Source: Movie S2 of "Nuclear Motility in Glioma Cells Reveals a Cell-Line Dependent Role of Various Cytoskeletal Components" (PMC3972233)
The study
The authors use micro-contact printing to confine single rat C6 or human U87 glioma cells to narrow adhesive strips, track the nucleus and the cell over many hours, and test what actin, microtubules, their motor proteins and the centrosome contribute to nuclear movement.

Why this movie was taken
It is part of the basic description of the assay, before any drug is used. It shows untreated U87 human glioma cells in phase contrast; there is no fluorescent marker. Left panel: cells on a homogeneous fibronectin-fibrinogen coating. Right panel: cells on a printed pattern of the same proteins, an array of rectangles 200 µm long and 5 µm wide, with the surface between them treated with PLL-PEG to block attachment. The two panels are separate fields shown side by side. The methods give one image every 5 min for time-lapse recordings; the printed clock runs from 0 hr to 13 hr. Scale bar 100 µm. Playback 9 frames per second.

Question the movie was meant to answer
How do the shape and movement of U87 cells, and of their nuclei, compare on the uniform and the patterned surface?

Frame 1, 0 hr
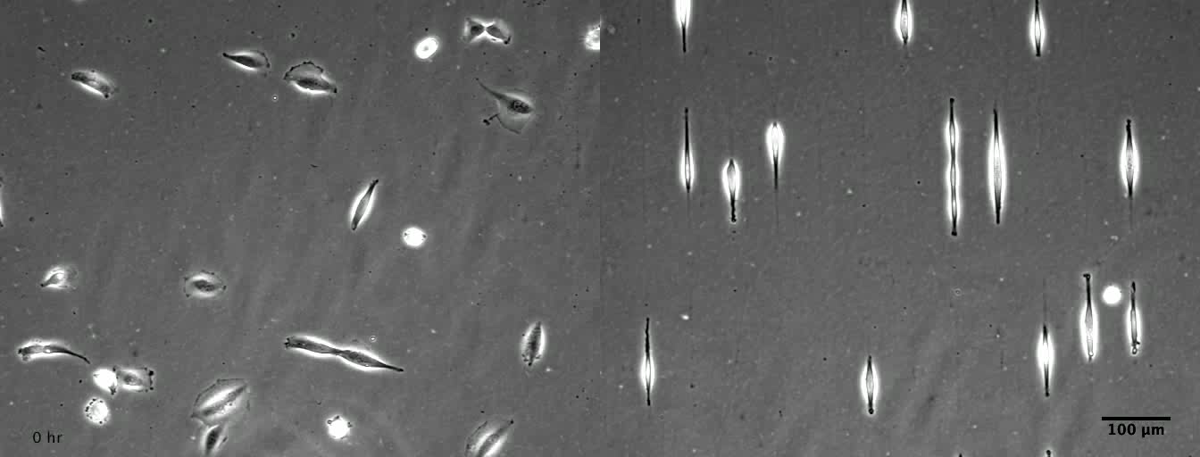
U87 glioma cells crawl by pushing out an actin-rich leading edge, gripping fibronectin and fibrinogen mainly through integrins, and pulling the rear and the nucleus forward with actomyosin. The nucleus is the largest, stiffest cargo, and in other cells both actin and microtubule motors can position it. This movie sets the untreated baseline: does confinement to one axis change how cell and nucleus move?

On the uniform coating the cells can adhere in any direction, and they have taken mixed shapes at unrelated angles: short spindles, a few with broad, thin lamellae, and one with a long tail. Several round, bright cells are thick and barely spread; they may be still attaching, dividing or dying.

On the pattern, adhesion is limited to 5 µm strips, and every attached cell is a spindle aligned with its strip, roughly 90–170 µm long. The cell body bulges around the presumed nucleus, its strong phase halo showing thickness, and tapers into thin, dark processes, some ending in small knobs. In several cells the bulge lies off-centre, so the two processes differ in length. One strip is filled end to end by two bulges, probably two cells in contact. A round cell beside the strips has not spread, as expected on PLL-PEG. Movement cannot yet be judged.

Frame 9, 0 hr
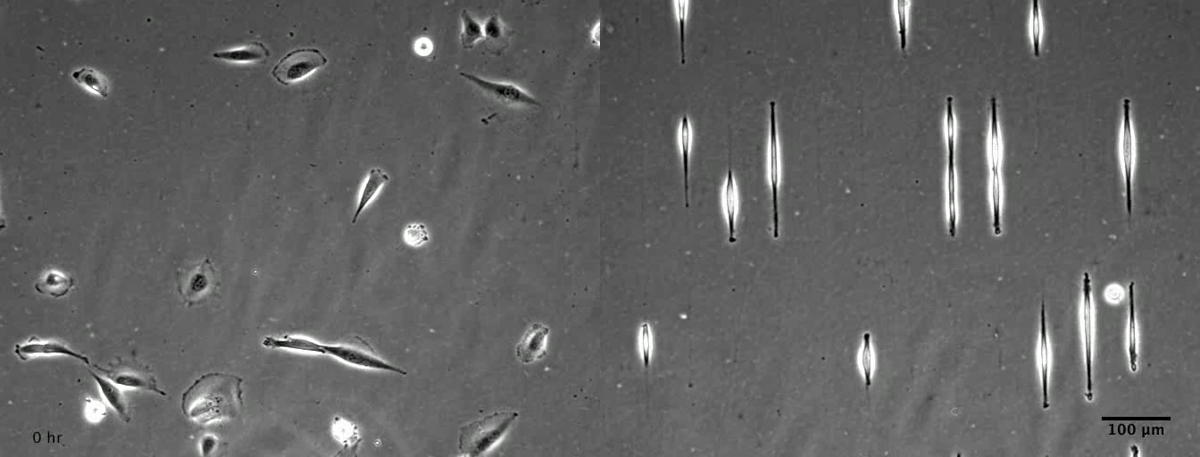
Confinement has turned crawling into shuttling along one axis, and the nuclei can move separately from the cell ends. In less than an hour, one cell body travelled about 40 µm into its long process while that process tip stayed nearly in place, so the longer process now lies on the other side. In its neighbour, the leading tip reached the strip end and stopped, yet the body kept advancing behind it. The nucleus is therefore probably being pulled or pushed by actomyosin or microtubule motors, which phase contrast cannot separate. Other cells lengthened until they filled their strips, while one in the lower row shortened by roughly half as its rear end withdrew, so adhesion and retraction are not balanced.

On the uniform coating, one round cell spread into a spindle, so it was viable and attaching or perhaps post-mitotic. Cells there mainly remodelled their lamellae: one fanned out broadly, while another drew in its side lamella, becoming a spindle.

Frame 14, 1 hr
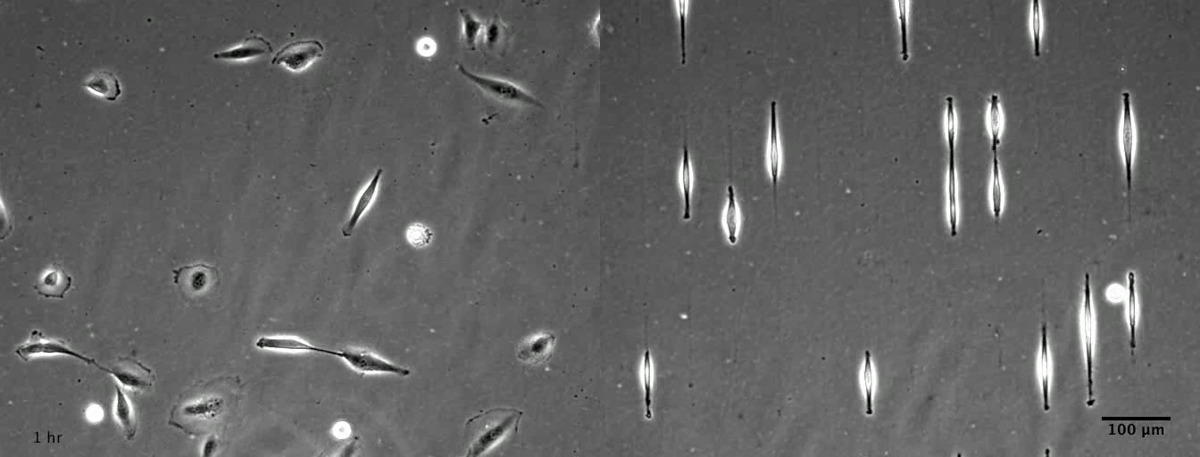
Two strip cells have turned round, so the shuttling already includes full reversals. In the left cell of the upper-left trio, a thin process had grown out behind while the body was still moving toward the strip end. The old front then let go and recoiled, and the body ran back nearly 60 µm toward the new tip, which gained only about 20 µm. The lower-left cell also released its front and sent its body back almost 50 µm, although its front had stopped some 40 µm short of the strip end. Blocked protrusion is therefore not required for turning. The abrupt recoil suggests that actomyosin tension built up until integrin adhesions gave way.

The middle trio cell, stopped at a strip end, compacted as its rear withdrew and then pushed out a new process from that former rear. This may be the start of another reversal, with protrusion switching to the free pole. In its right-hand neighbour the trailing process shortened slowly, then snapped in, leaving a retraction fibre. On a shared strip, the two bodies drew apart over a thin link, strengthening the two-cell reading.

On the uniform coating, bodies moved less. One cell replaced its fan-shaped front with a spindle, and a touching pair separated along a thin strand.

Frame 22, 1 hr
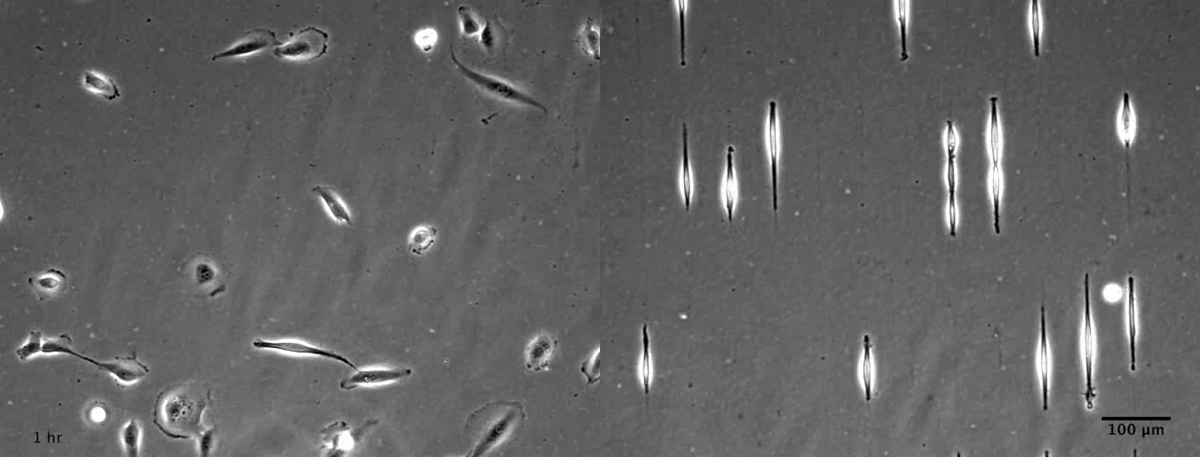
Reversal on the strips is becoming a repeating cycle. The middle cell of the upper-left trio, compacted at its strip end, has turned: its new process leads, its body moved about 45 µm back and its former front let go. The left trio cell and the lower-left cell have turned a second time. Each first extended a process by 30–40 µm away from its current front; only then did the old tip snap in by about 40 µm, and the body followed the new process. An actin-driven front thus forms at the opposite pole before the old adhesions yield.

Contraction can also outrun adhesion. The strip cell next to the round, unattached one abruptly shortened to about 65 µm, then re-extended both processes to about 135 µm within some 20 minutes, so the collapse was reversible. An upper-row cell's trailing process, about 55 µm long, snapped into its body late in the interval, leaving a retraction fibre. On one shared strip, two bodies closed up tightly, then refilled the strip with their outlines still merged.

On the uniform coating, a central spindle drew in, briefly spread a broad front and became a spindle at a new angle. Free to choose direction, it turned; strip cells can only reverse.

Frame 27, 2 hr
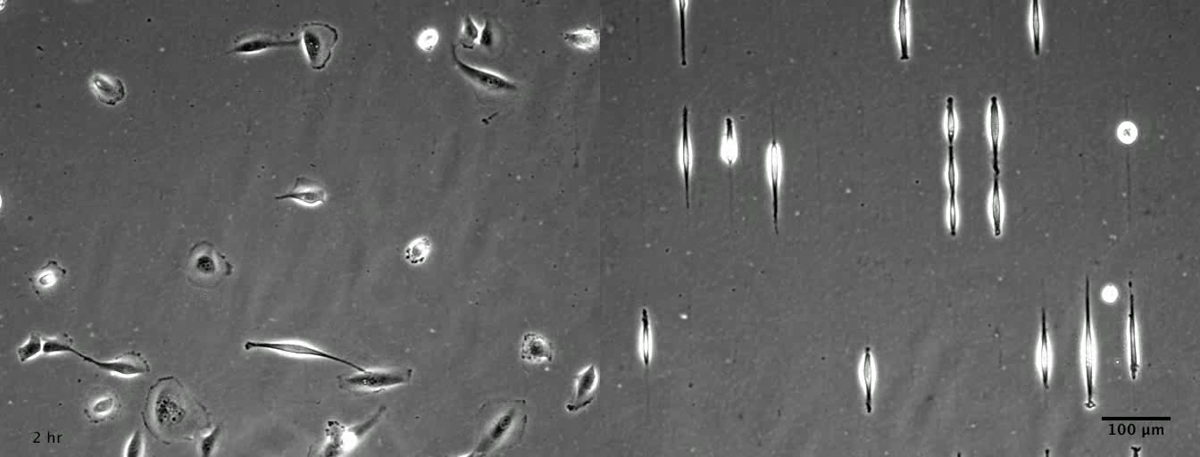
One upper-row strip cell has probably entered mitosis: over about 15 minutes it rounded into a compact, bright sphere with a small dark structure inside, possibly condensed chromosomes, still tethered by its retraction fibre. Detachment before death would look similar, and daughter cells would settle it. The late snap of its 55 µm process, noted earlier, may therefore have begun this rounding rather than been migratory rear release.

Its neighbours across the row show nuclear transport again. One body advanced 60–70 µm while its front gained about 45 µm and its rear let go. Another reversed: a new leading process grew steadily, then the opposite end released abruptly, leaving a fibre. A third body moved roughly 40 µm, ending nearly central as the process behind it regrew.

One shared-strip pair pulled apart to a thin link, then re-extended into contact.

On the uniform coating, a round cell flattened within minutes, and the central cell again swung its axis.

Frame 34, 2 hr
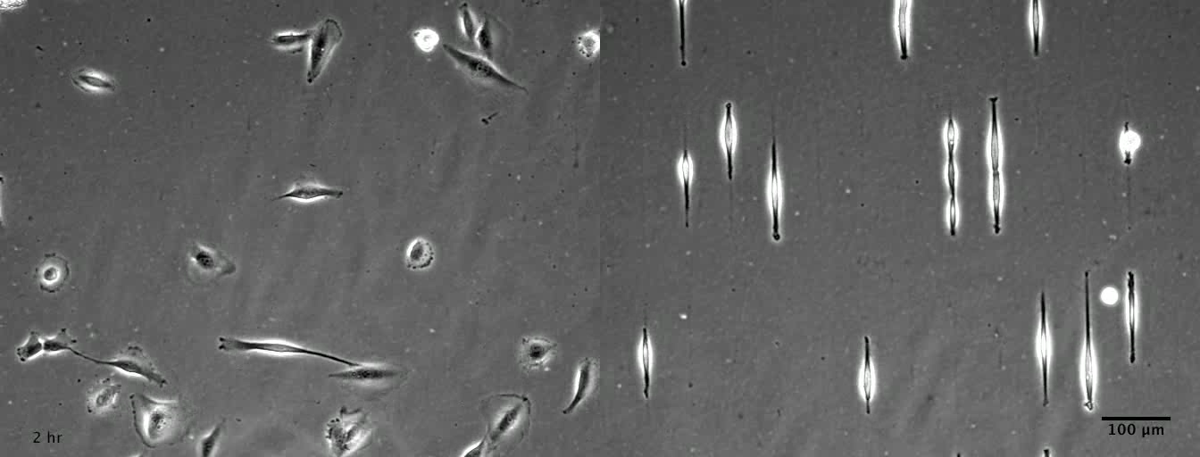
The turns are recurring at a fairly regular interval. The left cell of the upper-left trio and the lower-left cell have both let go of their upper fronts again, recoiling by 30–50 µm, and their bodies have moved back about 35 µm. Each last turned at this end about 115 minutes ago. Repeated growth, tension and adhesion failure could produce such a cycle, as could an internal polarity oscillator. The middle trio cell reached its strip end, compacted and extended a new process the other way, as it did an hour and a half ago at the opposite end.

The rounded strip cell is most likely going through mitosis. It became oblong with two dark marks, as in anaphase or telophase, and short processes then emerged at both poles along the strip. Two separate daughters cannot yet be resolved.

Nuclear transport also appears without net cell movement. In the longest lower-row cell, the body slid about 25 µm while both tips stayed almost fixed, so internal actomyosin or microtubule motors probably moved it.

The cell beside the unattached sphere shortened to about 85 µm, then re-extended to about 130 µm. The right-hand shared pair closed up and refilled its strip; the neighbouring strip shows three bulges, probably three cells. On the uniform coating, a fan-shaped cell became a spindle.

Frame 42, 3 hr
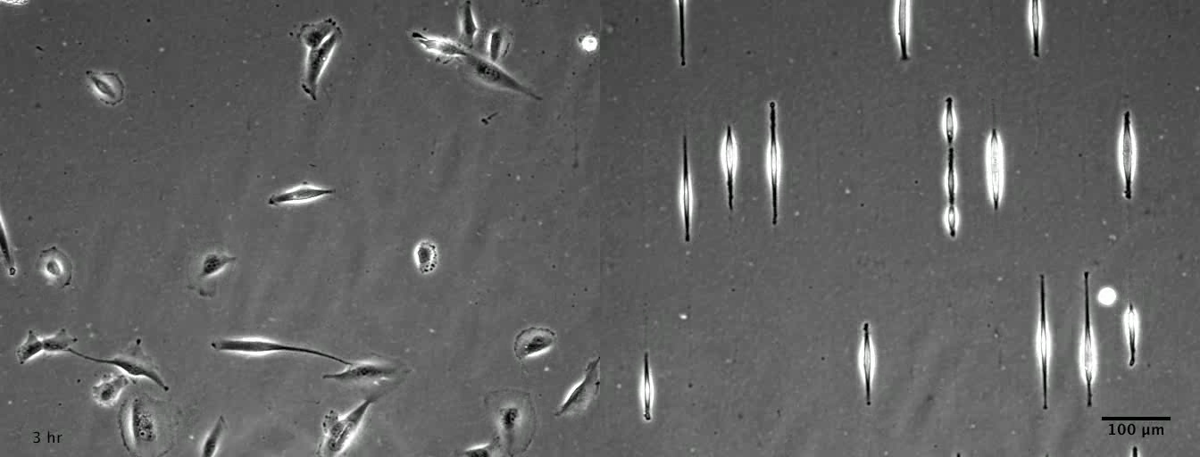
A new front again precedes loss of the old one. In the right-hand cell of the upper-left trio, the upper process extended about 25–30 µm while the lower tip still held the strip end. That lower process then snapped in by about 45 µm between successive images, and the body moved some 50 µm toward the new front. The lost process regrew about 35 µm, so actomyosin pull overcame adhesion without disabling protrusion there. Its left-hand neighbour and the lower-left cell carried their bodies about 40–50 µm to the lower end and are already sending processes back up, each for another turn.

The cell that rounded is an elongated body about 130 µm long, with long processes at both poles and a single visible bulge. Its recovery argues against death. The two dark marks seen earlier still favour mitosis, but overlapping daughters and failed cytokinesis cannot be told apart.

The right-hand shared-strip pair drew in both outer ends, shrinking from about 200 to 120 µm with its bodies merged in outline. The neighbouring strip's three bulges separated across thin links, supporting three cells.

On the uniform coating, a round cell flattened beside its spindle-shaped neighbour. Others broadened or reshaped their lamellae, with less body displacement than the most mobile strip cells.

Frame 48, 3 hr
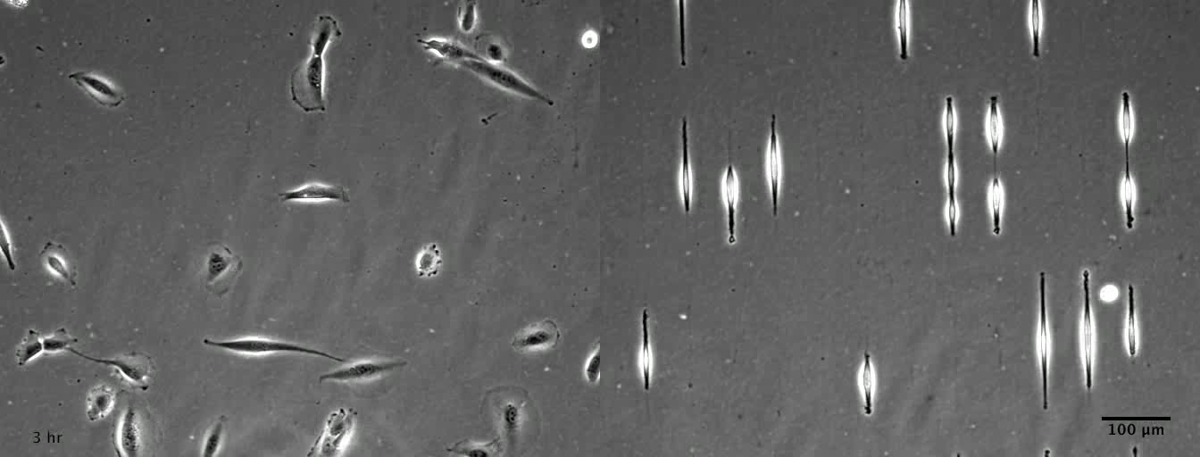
The rounded upper-row cell did divide, and its daughters were lying end to end. A constriction deepened midway along the body while both outer ends advanced, until the pair spanned about 200 µm, the strip's full length. The bodies then drew apart between two successive images, leaving a thin link that may be a midbody bridge or a retraction fibre. The outward protrusions probably build traction that pulls the daughters apart, and the strip sets their separation axis.

The right-hand shared-strip pair behaved similarly, re-extending to about 200 µm before its merged bodies abruptly parted, so outline merging there was reversible contact.

Single strip cells continued their cycles. In the left cell of the upper-left trio and in the lower-left cell, the upper process had regrown before the lower tip recoiled, and the bodies moved about 20 and 45 µm up. The middle trio cell carried its body about 50 µm as its rear withdrew and its front advanced. The cell beside the sphere elongated from about 90 to 140 µm, its bulge flattening, then contracted again.

On the uniform coating, one round cell became a spindle and another briefly rounded up, then flattened slightly, with little displacement.

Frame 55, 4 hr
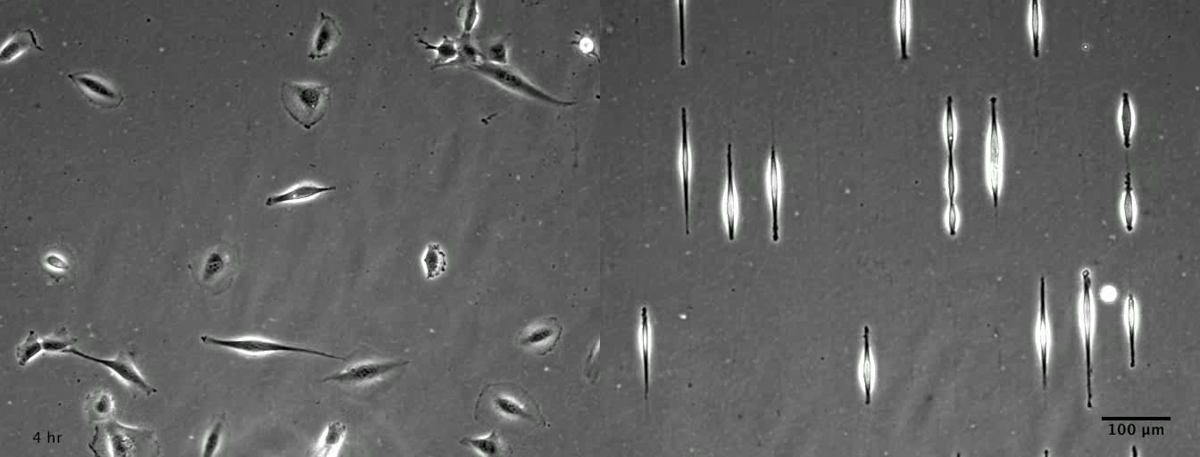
The daughters from the earlier division are losing their visible connection and sending protrusions back toward each other. The lower daughter first compacted beside the strip end, stretching the link. Over about 15–20 minutes it then respread as knobbed processes grew inward from both cells and the link thinned to near invisibility. Whether a midbody bridge was cut or a retraction fibre broke cannot be told.

Bodies again moved without matching gain at the front. The right-hand cell of the left trio first advanced its front to the strip end, then its rear snapped in by about 40 µm between images, fitting tension building before adhesions yielded. Its middle neighbour moved its body about 25 µm toward a fixed tip while the process behind lengthened. In the middle cell of the lower-right trio, the body moved about 35 µm toward an upper tip already at the strip end, while its lower process withdrew and then regrew to fill the strip within about 20 minutes. All three favour internal nuclear transport. The left trio cell and the lower-left cell carried their bodies about 30 µm further up. The shared-strip pair beside the three bulges re-merged in outline as its lower end withdrew.

On the uniform coating, a joined pair separated abruptly, one cell becoming a broad fan.

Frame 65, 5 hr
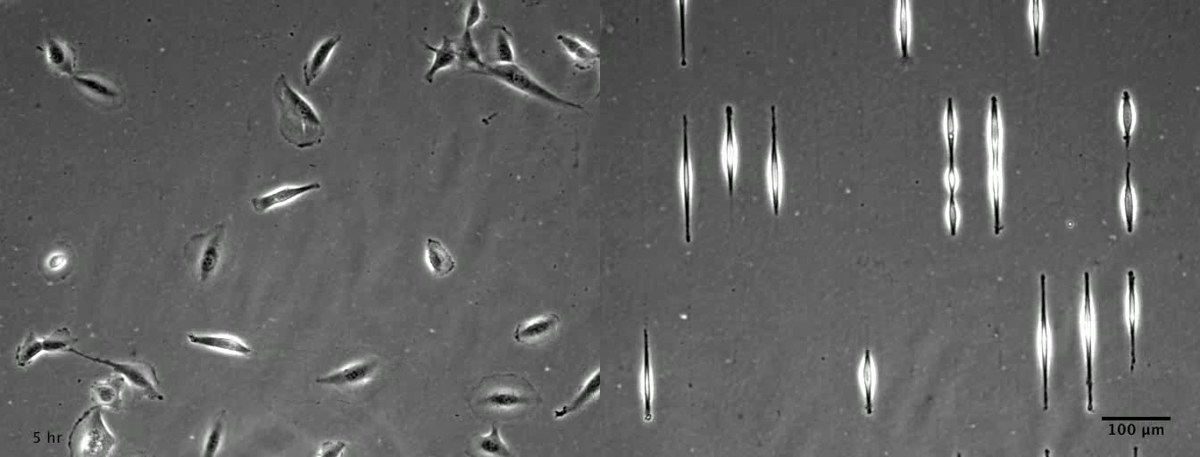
Several strip cells completed a front–rear switch by the same sequence: stalled front, new process behind, release, then body. In the right-hand cell of the left upper trio, the body first advanced about 30 µm toward a tip already stopped at the strip end, while the opposite process grew some 50 µm. Only then did the stalled tip snap in by about 40 µm, and the body returned a similar distance. The lower-left cell released its upper front in two jumps, moved its body about 65 µm down and regrew an upper process. The left trio cell's upper process also recoiled, then regrew to near the strip end as its body moved about 30 µm down. The middle trio cell shed its rear, leaving a retraction fibre, and carried its body about 75 µm.

The daughters met across the strip, then drew back to at most a faint link, suggesting transient contact. The unattached sphere drifted away, confirming that it had no firm hold on PLL-PEG.

On the uniform coating, a long-tailed spindle shortened from about 205 to 90 µm as its body advanced some 45 µm. Its tail thinned and drew in over about half an hour, then recoiled abruptly between two images, so rear release powers displacement here too.

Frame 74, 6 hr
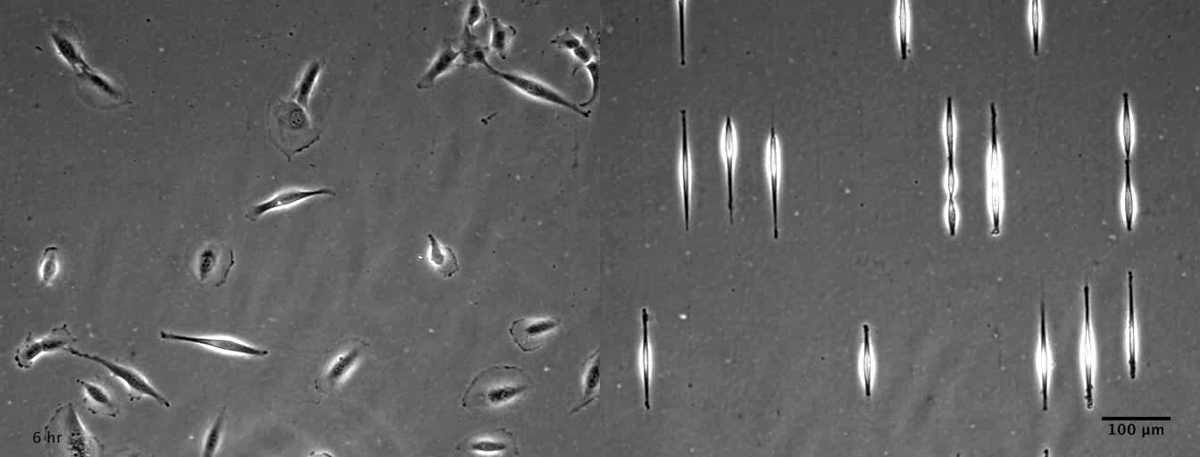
Losing one end has two outcomes on the strips: quick recovery, or a turn when the body moves the other way. In the lower-right trio, the middle cell's upper process snapped in by about 40 µm, leaving a retraction fibre, and regrew to the same place within about 10 minutes. Its right-hand neighbour lost its upper front over about 15 minutes as its body moved about 40 µm down, then re-extended upward just as fast. Regrowth along a vacated path may follow such fibres, as daughter cells do when they respread after mitosis (PMC7614879), although the strip offers the same path. The left cell retracted more slowly, regaining only part. The lower-left cell turned again: its upper process grew about 30 µm, its lower front then let go, and its body moved about 35 µm up.

The left cell of the upper-left trio now reaches nearly end to end, and its body drifted only about 15 µm, so its earlier cycle has slowed. The right-hand shared-strip pair contracted from one end to about 125 µm, then re-extended to roughly 190 µm. The daughters regained contact and kept it.

On the uniform coating, the shortened spindle re-elongated to about 160 µm, a round cell spread, and a fan cell contracted, then flattened around its nucleus.

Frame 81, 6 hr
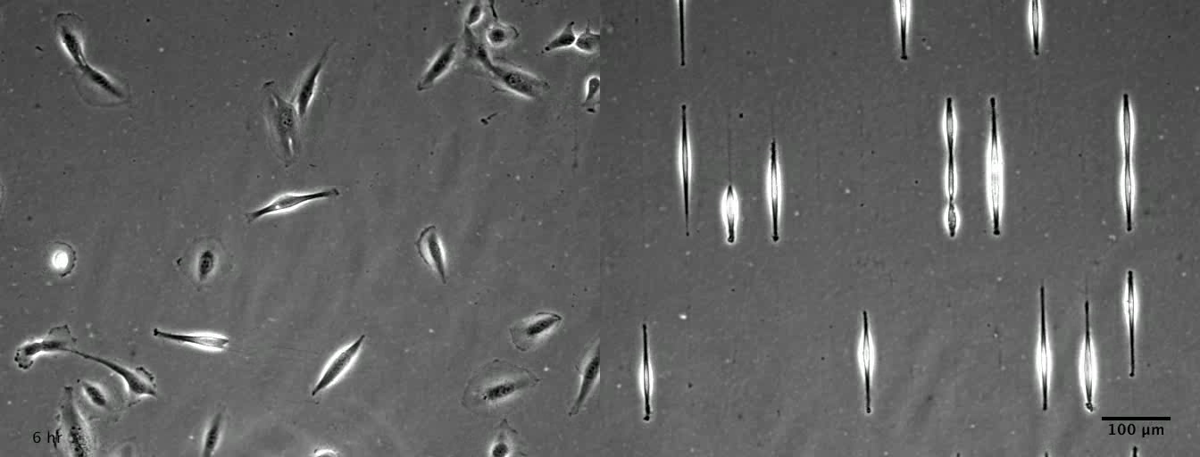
The middle cell of the left upper trio has turned and is making a long sustained run, matching its run at about 2 hr. Its body travelled about 90 µm along the strip in roughly 35 minutes, at a fairly steady pace, while its front gained only about 30 µm and stopped at the strip end. The rear let go early, leaving a long retraction fibre, and the body kept advancing after the front stopped. Rear contraction by actomyosin could squeeze the nucleus forward, though microtubule motors are not excluded.

The lower-left cell also turned: its upper front recoiled by more than 50 µm and its body moved about 40 µm toward a lower tip that was already at the strip end, while the upper process began to regrow. The trio's right-hand cell lost its upper process suddenly, regrowing only part, as its body moved about 25 µm down. The daughters stayed in contact, their junction thickening.

On the uniform coating, the central spindle contracted by about a third, then re-extended within about 10 minutes, so reversible collapse does not require confinement. Two elongated cells withdrew long ends, and a small cell rounded up inside a thin residual rim, possibly entering mitosis.

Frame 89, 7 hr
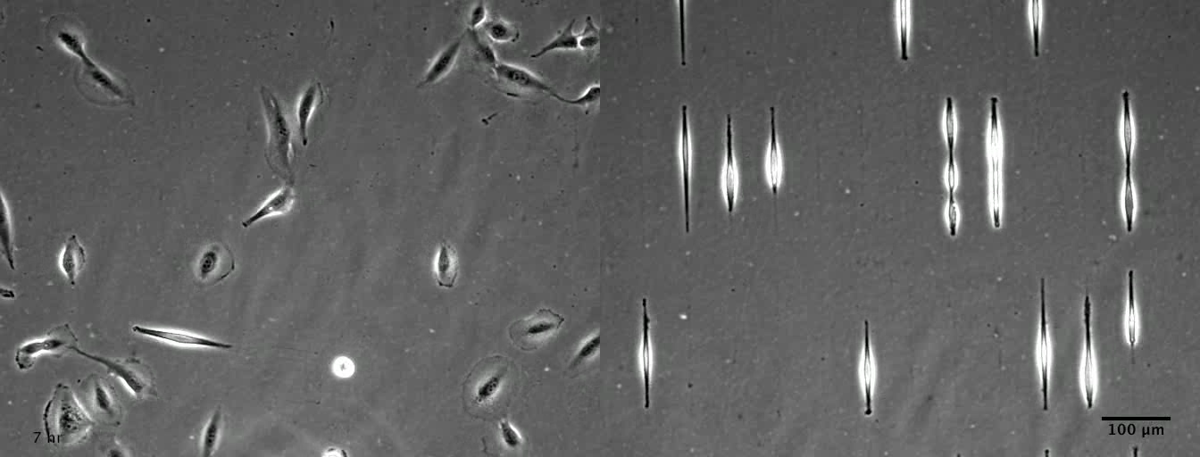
The middle cell of the left upper trio has reversed. Stopped and compacted at the strip end, it drove a new process of roughly 95 µm back along its own retraction fibre. Its old front let go only after that process was well advanced; the body then moved about 50 µm back and a short process regrew behind. The new front thus came before release, and the fibre may have guided it. Its right-hand neighbour followed the same order: its upper process extended, the lower one snapped in by about 50 µm, leaving a fibre, and the body followed its upper front. The lower-left cell turned too, releasing its lower tip once its upper process had regrown and moving its body about 35 µm up. The daughters contracted briefly, then re-extended, still touching.

On the uniform coating, a spindle rounded within minutes into a sphere and stayed so, probably in mitosis, though detachment is possible. The small cell I suspected of entering mitosis respread as one spindle, so its rounding was probably transient. Another spindle lost its long tail abruptly, then extended the opposite way: sudden release is not unique to strips.

